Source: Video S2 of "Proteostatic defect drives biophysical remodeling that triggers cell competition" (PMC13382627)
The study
The authors use MDCK (canine kidney epithelial) cells with a tetracycline-inducible shRNA that lowers the ribosomal protein Rpl24, and ask how these cells behave alone or mixed with normal MDCK cells.

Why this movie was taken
It is the wide-field, lower-magnification view of the mixed culture with tetracycline. MDCK-pTR Rpl24-shRNA1 cells (GFP, green) were pretreated with tetracycline for 48 h, then plated with unlabelled normal MDCK cells at 1:10; imaging began 24 h after plating. The grey background shows all cells. SYTOX Orange, a DNA dye that enters only cells with damaged membranes, was added 30 min before imaging; it probably appears as the yellow-orange signal, but the colour is not stated. Single panel, confocal microscope, one image every 30 min for 24 h; printed clock in minutes. Scale bar 10 µm.

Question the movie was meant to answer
What happens over 24 h to the green cells and to the unlabelled cells around them, and does SYTOX signal appear, in which cells, and when?

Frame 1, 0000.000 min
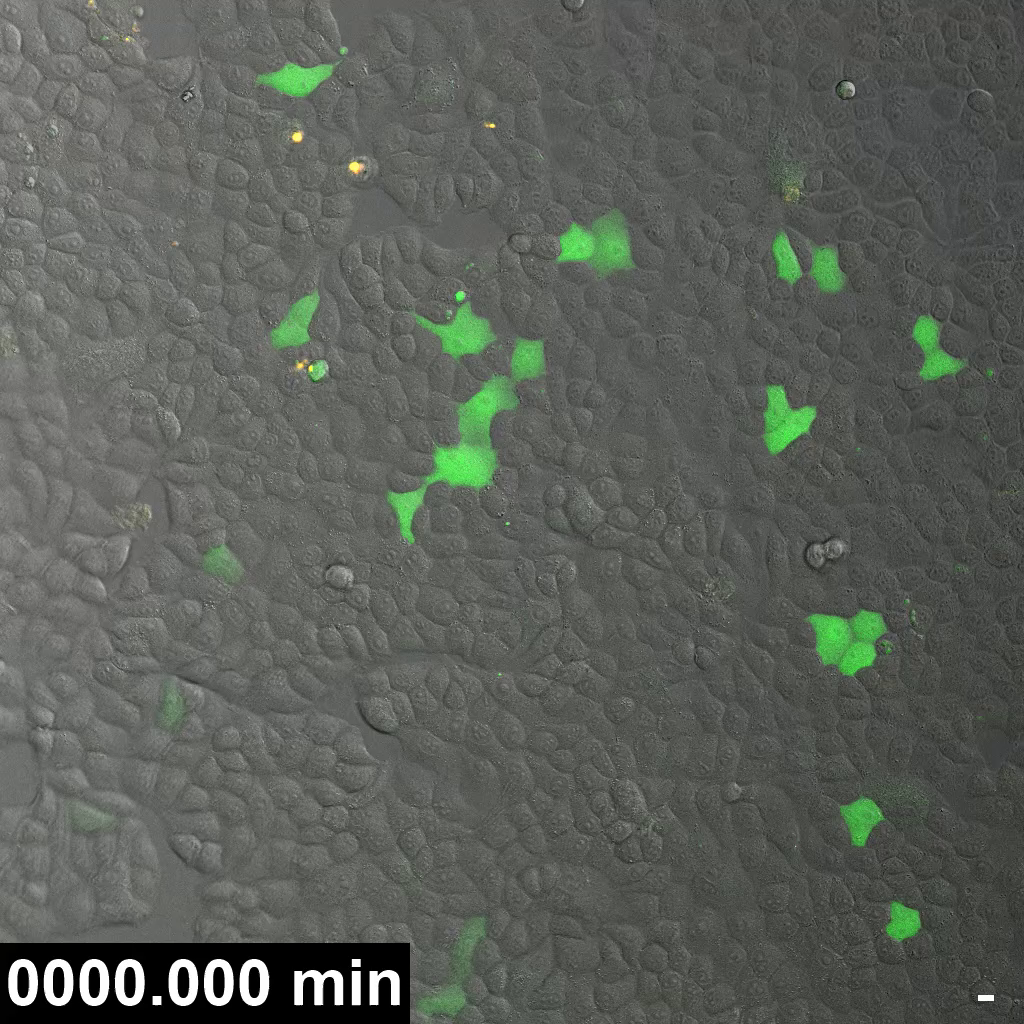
MDCK cells build a kidney epithelium: a single sheet held together by cadherin junctions, in which neighbours sense one another's tension, crowding and fitness. This sheet is a mosaic. The GFP cells carry the Rpl24 shRNA, and after about three days of tetracycline they should be short of a large-subunit ribosomal protein, which probably limits protein synthesis and growth. The unlabelled majority is normal. The experiment asks whether normal neighbours turn that handicap into elimination, and whether any loss involves membrane rupture, which SYTOX would report by reaching DNA.

At the start the sheet is nearly confluent, with a few gaps still to close. A rounded unlabelled doublet stands out among the flat normal cells; it could be a recent division or two loosely attached cells. Most of the roughly 25 GFP cells are intact members of the layer, alone or in clusters of a few, flat and angular with evenly filled cytoplasm and no SYTOX. Several have concave sides and drawn-out corners, as if neighbours bulge into them, though this could also be their own spreading. They look scarcer than one in ten, perhaps from earlier loss, slower growth or uneven plating. Some death has already happened: small round GFP fragments lie beside living cells, and the few SYTOX-positive bodies are compact, one next to a shrunken GFP cell. The origin of the others cannot be told.

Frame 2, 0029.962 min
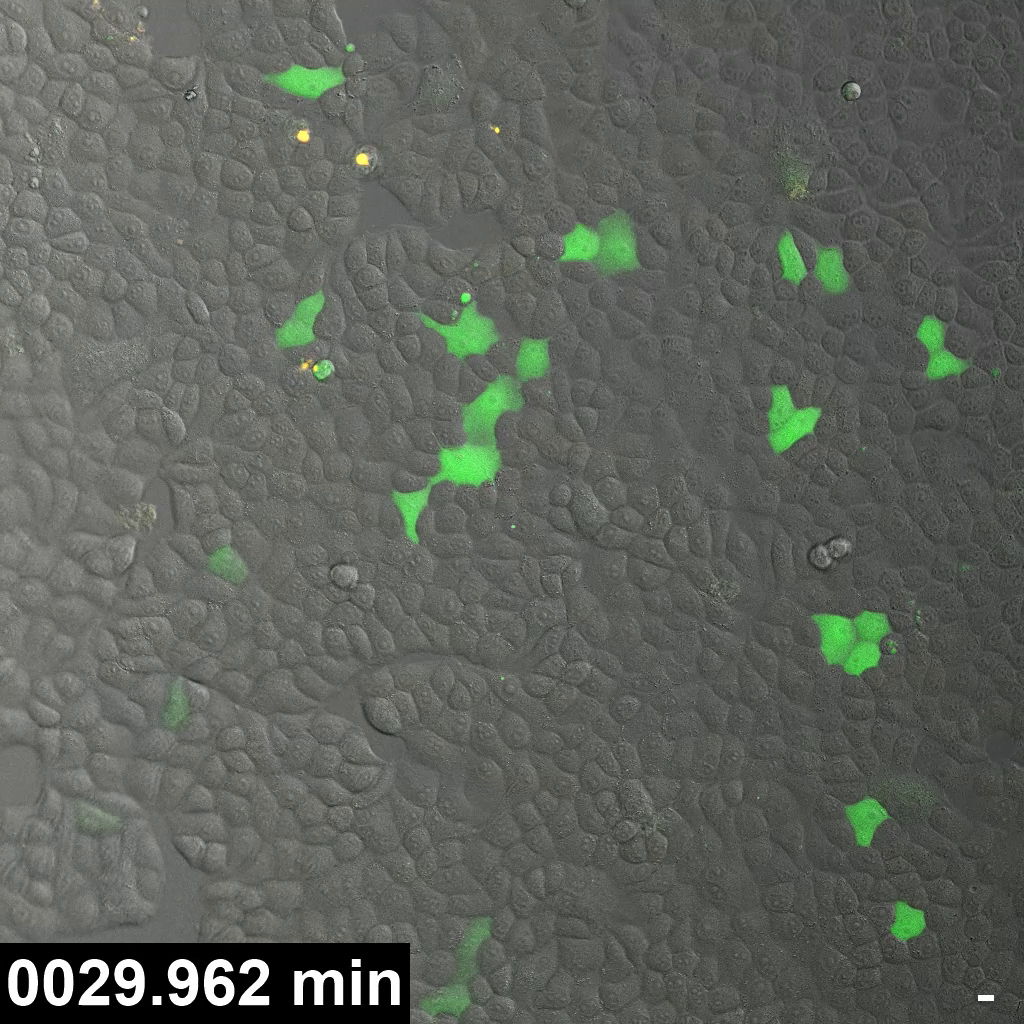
The mosaic sheet holds steady over this half hour. Every intact GFP cell keeps its place among the same neighbours, with much the same outline and evenly filled cytoplasm, and none newly takes up SYTOX; the small common displacement of all cells is stage drift. If normal neighbours are acting on the Rpl24-depleted cells, the effect is slower than 30 min or has not yet reached a breaking point. The drawn-out corners and concave sides persist, so they are a sustained shape in the packed layer rather than a brief contraction.

The shrunken GFP cell beside the SYTOX-positive debris still holds its GFP without obvious SYTOX of its own, which suggests that its membrane remains largely closed although the cell looks unhealthy. The V-shaped GFP patch is divided by an internal boundary, so it is probably two adjoining cells.

The unlabelled doublet has stayed round, which still fits either new daughters that have not flattened or cells that are only loosely attached.

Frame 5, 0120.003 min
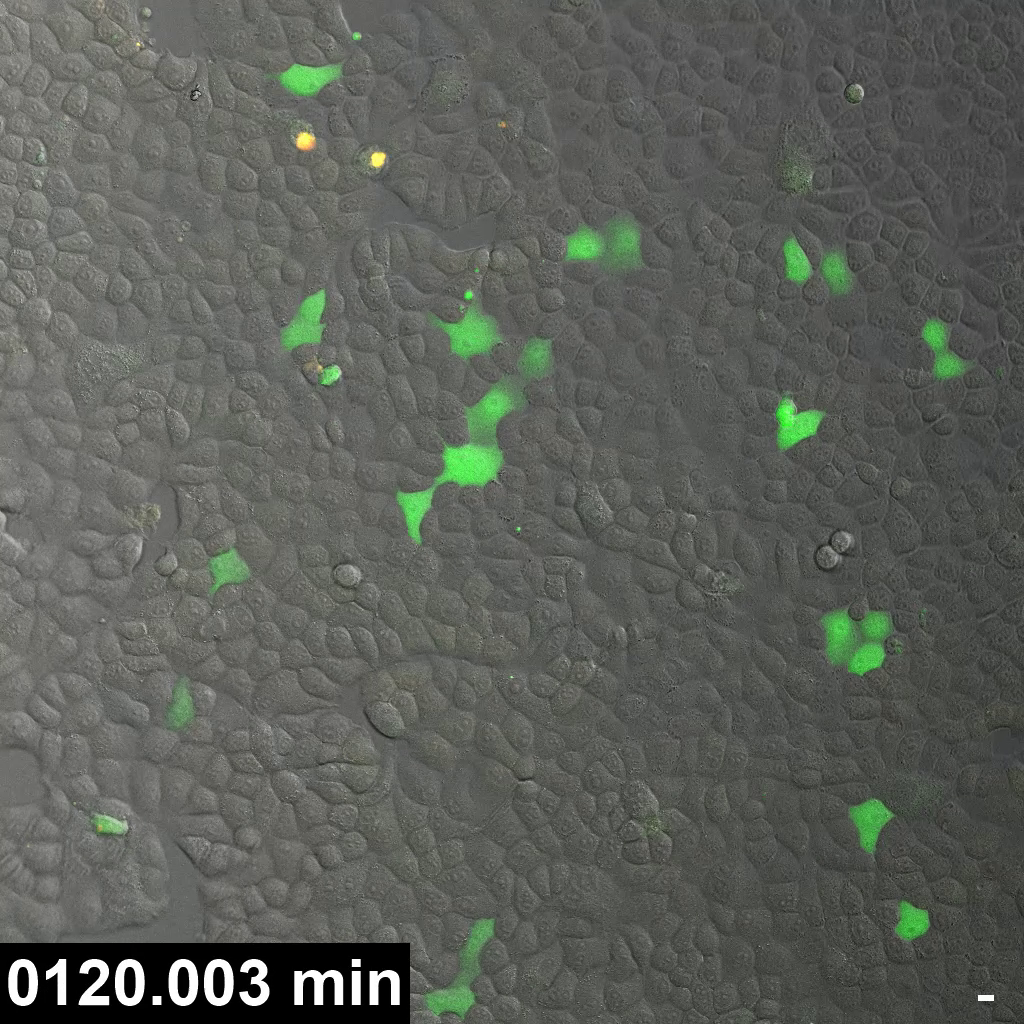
Individual Rpl24-depleted cells now begin to collapse, abruptly and one at a time. In the V-shaped pair, the upper cell stays spread until about 90 min, then within 30 min shrinks into a compact, lobed body with brighter GFP, while its GFP partner keeps its shape. Concentrated GFP without clear SYTOX suggests the membrane is still closed; actomyosin-driven contraction, as in apoptosis or extrusion, is probable. Mitotic rounding is less likely given the small, lobed form.

A second, faint GFP cell near the gap compacted earlier, by 60 min, and now shows a slight SYTOX-like tinge at one end, so permeabilization may be following shrinkage. The already shrunken cell has become more irregular, still holding GFP.

The other GFP cells remain in place; their softer, dimmer signal fits a focus change better than GFP loss. An unlabelled cell rounds up over the edge of the three-cell GFP cluster by 60 min and by 120 min sits in a notch between two of its members, so unlabelled cells can wedge into GFP-GFP contacts. The unlabelled doublet is still round after two hours, which favours loosely attached cells over newborn daughters.

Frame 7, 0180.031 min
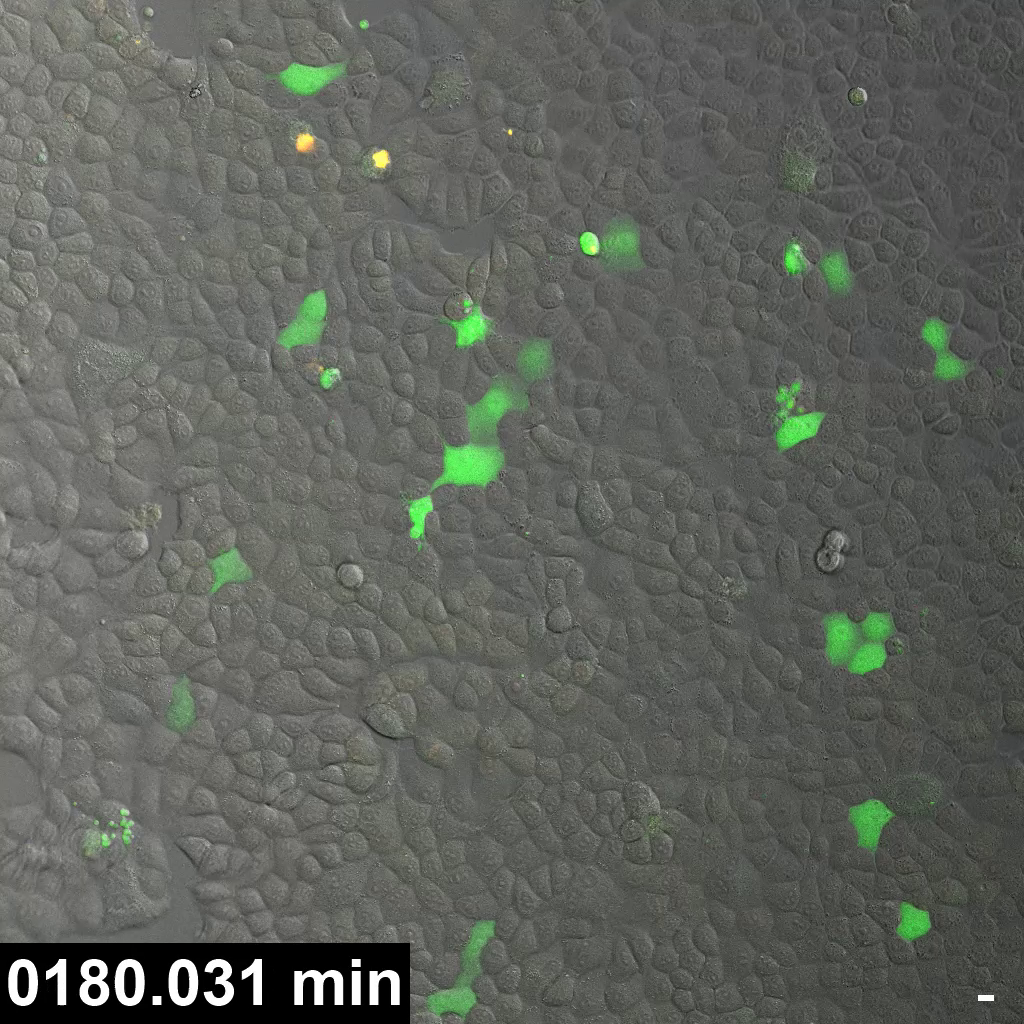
Rpl24-depleted cells are now dying in quick succession, and the two that collapsed first go on to break up. The upper cell of the V-shaped pair and the one near the gap both divide into clusters of small GFP beads, the latter by 150 min. Beads that keep their GFP must be largely sealed, so these are probably apoptotic bodies, pinched off by caspase-driven actomyosin contraction and blebbing. The near-gap cell's faint SYTOX-like tinge has not grown, which weakens my suggestion that it was permeabilizing.

Four more GFP cells shrink and brighten: two begin by 150 min, and two stay spread until then but have contracted by 180 min, one leaving thin retraction strands. One becomes a smooth, round body with a small SYTOX-like spot, perhaps early leakage; the others show none clearly.

Touching GFP partners often remain spread, so collapse is decided cell by cell. No comparable wave appears among unlabelled cells, but this alone cannot separate competition from intrinsic Rpl24 toxicity.

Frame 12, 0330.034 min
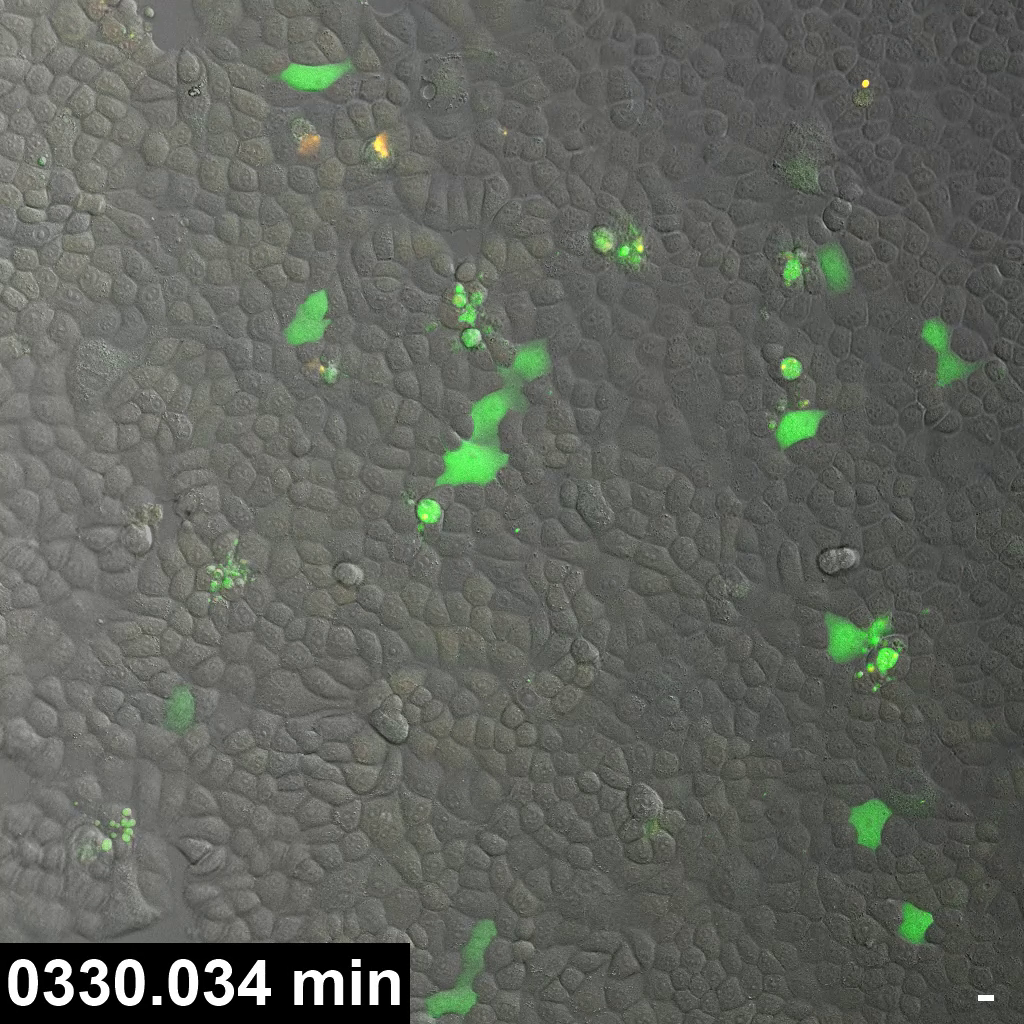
The Rpl24-depleted cells keep dying asynchronously, in a repeatable order: contraction, fragmentation, then limited leakage. A GFP cell surrounded only by unlabelled neighbours stays spread until 210 min, contracts by 240 and is a cluster of beads by 270, so collapse does not need GFP-GFP contact. In the three-cell cluster, one member starts contracting by 210 min and a second has shrunk by 330. The spread partner of the smooth, round dying cell holds until 240 min, then contracts and breaks up by 300.

Small SYTOX-like spots now appear in several shrunken GFP bodies, after contraction. This fits apoptosis with late permeabilization, probably of condensed chromatin, better than primary rupture. One apparently unlabelled body, already rounded at the start, takes up SYTOX by 270 min and breaks up by 300.

The V-pair's beads regather into a round body, so at least some were probably blebs still attached, not separated apoptotic bodies as I suggested. Meanwhile the unlabelled sheet narrows its gaps and remains largely intact, while other GFP cells, including a chain of three, stay spread.

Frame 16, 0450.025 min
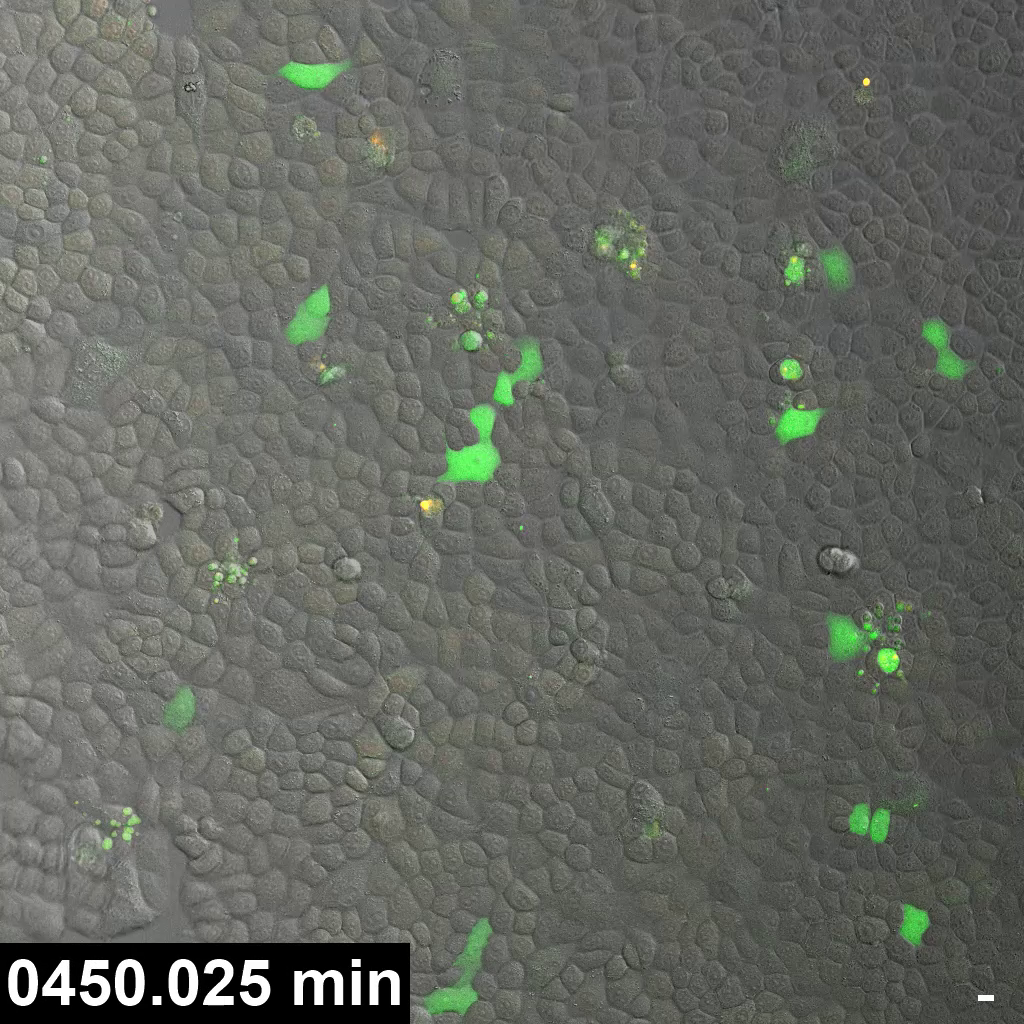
Some Rpl24-depleted cells are still fit enough to divide, even while earlier casualties disintegrate. An isolated GFP cell that is one flat polygon at 420 min is two equal, closely apposed bodies at 450, which fits cytokinesis. In the three-cell chain, the middle cell has given way to two smooth, evenly filled, tapering bodies, one against each GFP neighbour; without beads or SYTOX, these are probably daughters too. Rpl24 loss therefore does not block the cell cycle in every cell, although knockdown may vary.

No other spread GFP cell clearly collapses, so the wave of death has slowed. The round dying body below the chain keeps its GFP until 420 min, then by 450 has lost most of it and stains strongly for SYTOX. Cytosol escaping as dye reaches DNA indicates late rupture, probably secondary necrosis. Other corpses retain GFP with only small SYTOX spots, while in the three-cell cluster one shrunken member breaks into vesicles and its partner remains spread.

The two corpses that were SYTOX-positive from the start lose most of their signal in these two hours, one after its stain had turned diffuse. Their DNA is probably dispersing or being degraded, so SYTOX marks only one stage of a corpse's history.

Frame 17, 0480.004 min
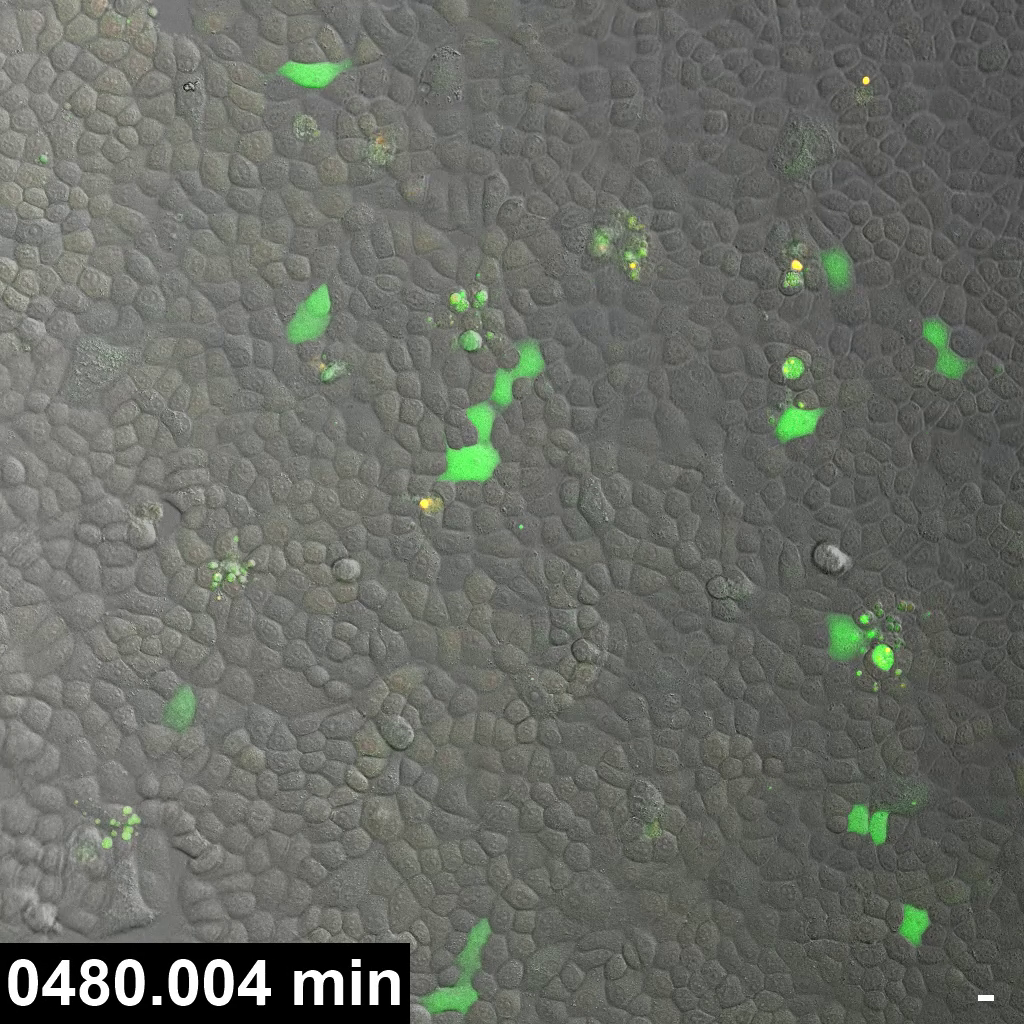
The Rpl24-depleted daughters are settling back into the epithelium. The isolated pair, two rounded halves at 450 min, has become flat and angular while still touching. This supports division, since daughters normally re-spread after cytokinesis, whereas dying cells here stay compact or fragment. The two presumed daughters in the chain also spread toward each other, nearly closing the space between them, with even GFP and no SYTOX, which strengthens that reading too.

A second corpse now ruptures late. The shrunken GFP body beside a spread GFP cell loses most of its GFP within this half hour, leaving granular remnants next to a compact, intensely SYTOX-positive mass, probably condensed chromatin. Its spread neighbour is unchanged, so the rupture does no visible immediate harm to it. Other shrunken bodies, including the round one from the V-pair, still keep their GFP, so the delay between contraction and rupture varies widely. No spread GFP cell newly collapses, and the lull in death continues.

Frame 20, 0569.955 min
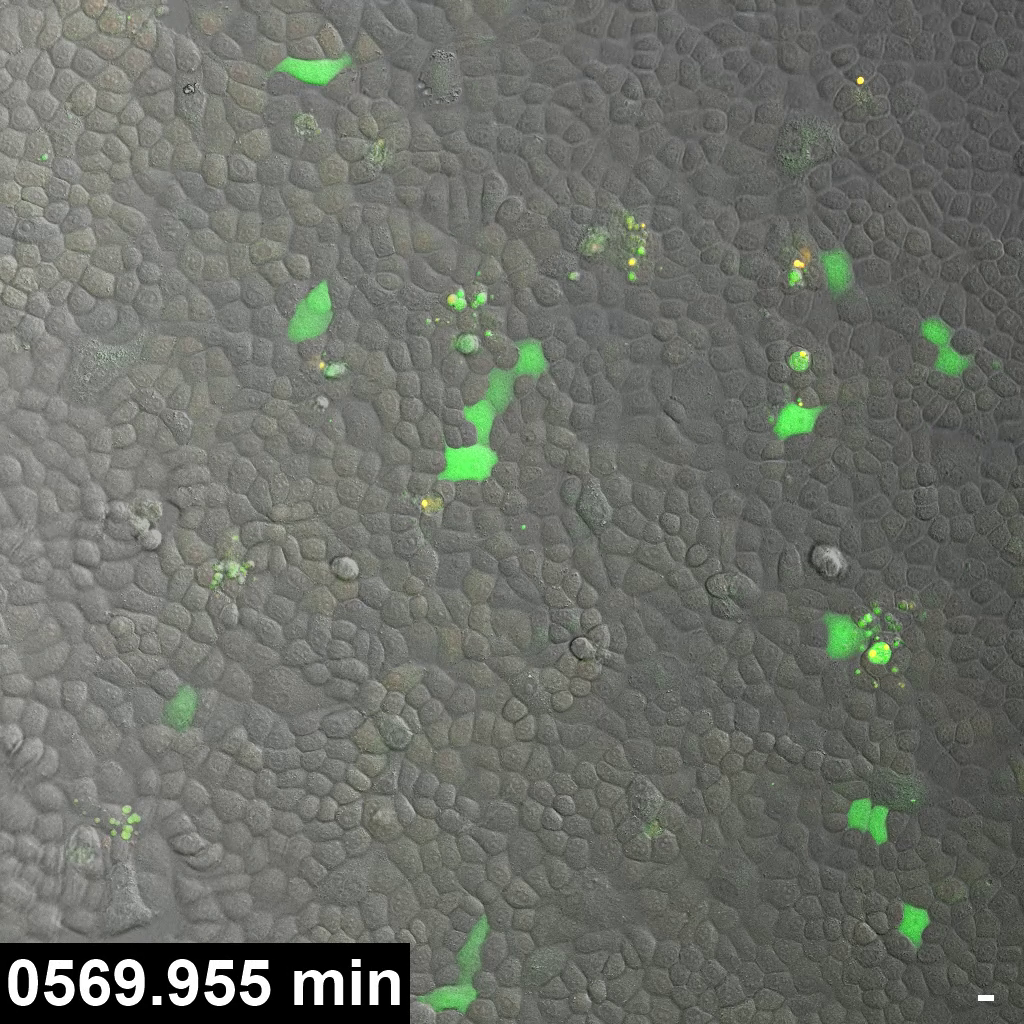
The surviving Rpl24-depleted cells hold their places through another 90 min with no new collapse, so the lull continues. Those that passed the early wave may have weaker knockdown or better tolerance, though some may still be on a slower course. In the chain, the upper presumed daughter broadens by about 510 min and its GFP dims as the same cytosol spreads thinner, closing the space to its sister. That completes the re-spreading expected after division.

The corpses change more than the living cells. Two round dying bodies gain clearer SYTOX spots, one by 510 min and the other more gradually, yet keep much of their GFP. The small dye therefore reaches DNA before the larger protein is lost, which suggests partial permeability or leaky nuclear fragments before full rupture. Beside the already ruptured corpse, diffuse SYTOX signal appears, perhaps loosening or spilled chromatin, without visible harm to its spread GFP neighbour. The unlabelled sheet remains continuous, with no wave of death.

